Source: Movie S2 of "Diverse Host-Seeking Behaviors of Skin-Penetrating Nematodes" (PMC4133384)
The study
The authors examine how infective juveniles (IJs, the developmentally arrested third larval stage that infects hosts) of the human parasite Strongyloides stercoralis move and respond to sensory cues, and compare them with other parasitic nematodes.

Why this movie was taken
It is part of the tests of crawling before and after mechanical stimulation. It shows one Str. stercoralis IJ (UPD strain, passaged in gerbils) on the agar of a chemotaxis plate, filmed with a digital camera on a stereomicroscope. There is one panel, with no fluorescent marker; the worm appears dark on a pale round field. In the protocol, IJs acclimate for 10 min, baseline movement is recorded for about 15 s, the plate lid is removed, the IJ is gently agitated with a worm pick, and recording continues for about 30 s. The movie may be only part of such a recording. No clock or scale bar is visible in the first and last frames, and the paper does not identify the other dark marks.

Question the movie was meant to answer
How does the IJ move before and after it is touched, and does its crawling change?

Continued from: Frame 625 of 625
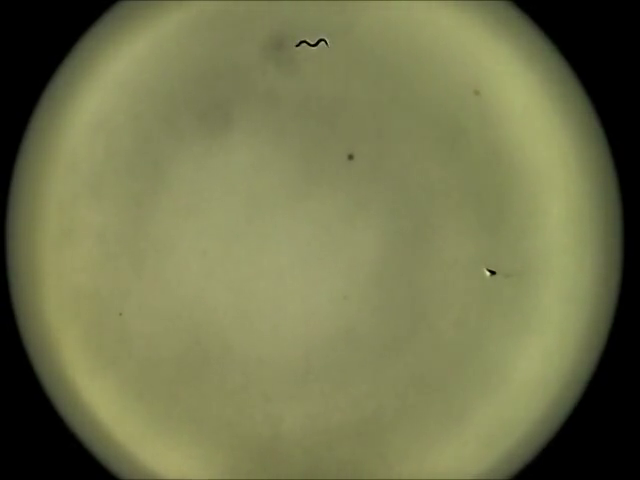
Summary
The larva crawls by alternating dorsal and ventral muscle contractions. Bends start at the head and pass tailward, and the agar's water film turns them into forward thrust. From frames 1 to 185 it crawled forward untouched, with some variation in pace and heading. The pick first showed as a blurred shadow at about frame 139. A deep head bend at about 145 to 155 then steered the larva some 40 degrees toward the pick's side before any contact, without halting it. The pick reached its neck at about frame 187, covered its front by 189, and by 195 was probably pressing it against the agar. The head tip stayed visible beside the pick and kept pushing outward, and by 205 the larva was emerging head first from a dent in the agar. It then crawled forward to frame 625, steering most clearly between about 485 and 530. Touch neurons and command interneurons like those of *C. elegans* probably control these choices, but none is visible here. Muscle, cuticle and motor circuits evidently still worked after pressing. The frames carry no clock, so the times are frame numbers.

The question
The movie answers much of it for this animal. The larva crawled forward before touch and afterward, so touch neither started nor stopped its crawling. No reversal or freezing appears: the head tip advanced in every view from contact to release, although the covered mid-body could not be followed. Speed did not change at once. It was about 1.5 body lengths per 100 frames before touch and again just after (220 to 285), rose to about 1.9 from 285 to 519, and returned to about 1.5 from 519 to 617. In the fast stretch each bending cycle shortened from about 27 or 28 frames to about 24, and each carried the larva slightly farther. The gain was therefore about a quarter, delayed and temporary. The *Str. ratti* larva in the paper's companion movie, by contrast, sped up about threefold or more once the pick had gone. With one animal per species and no untouched control, the movie cannot establish that touch caused the change here.

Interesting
1. Across contact the larva's course shifted by roughly 65 degrees, away from the side the pick came from (frames 157 to 185 against 211 to 285). About 40 degrees of this undid the turn toward the pick's side made just before contact. This could be avoidance, passive displacement or ordinary steering, since comparable turns occurred untouched. Confidence is high for the shift, low for its cause. Test: touch many larvae from randomised sides and include lowered-pick controls without contact.

2. Neck contact and firm pressing evoked no visible backing up (frames 187 to 213). Forward drive may override touch in host-seeking larvae, or front and rear signals may compete; in *C. elegans*, the choice between reversing and sprinting depends on stimulation of both ends [PMC8827482]. Confidence is high that no sustained reversal occurred, low for the reason. Test: touch head or tail alone with a fine hair, viewed from below, and compare after silencing touch neurons.

3. The rhythm quickened only about 100 frames after contact and then relaxed, and between about 560 and 600 strong head bends faded before reaching the tail, whereas the next bend ran its full length (600 to 625). This could be a slow rise and fall in motor drive or local changes in surface friction. In *C. elegans*, mechanical stimuli raise forward speed for up to two minutes [PMC6162336]. Confidence is moderate for the pattern, low for the cause. Test: track bending rate and wave depth in touched and untouched larvae on agars of different stiffness and wetness.

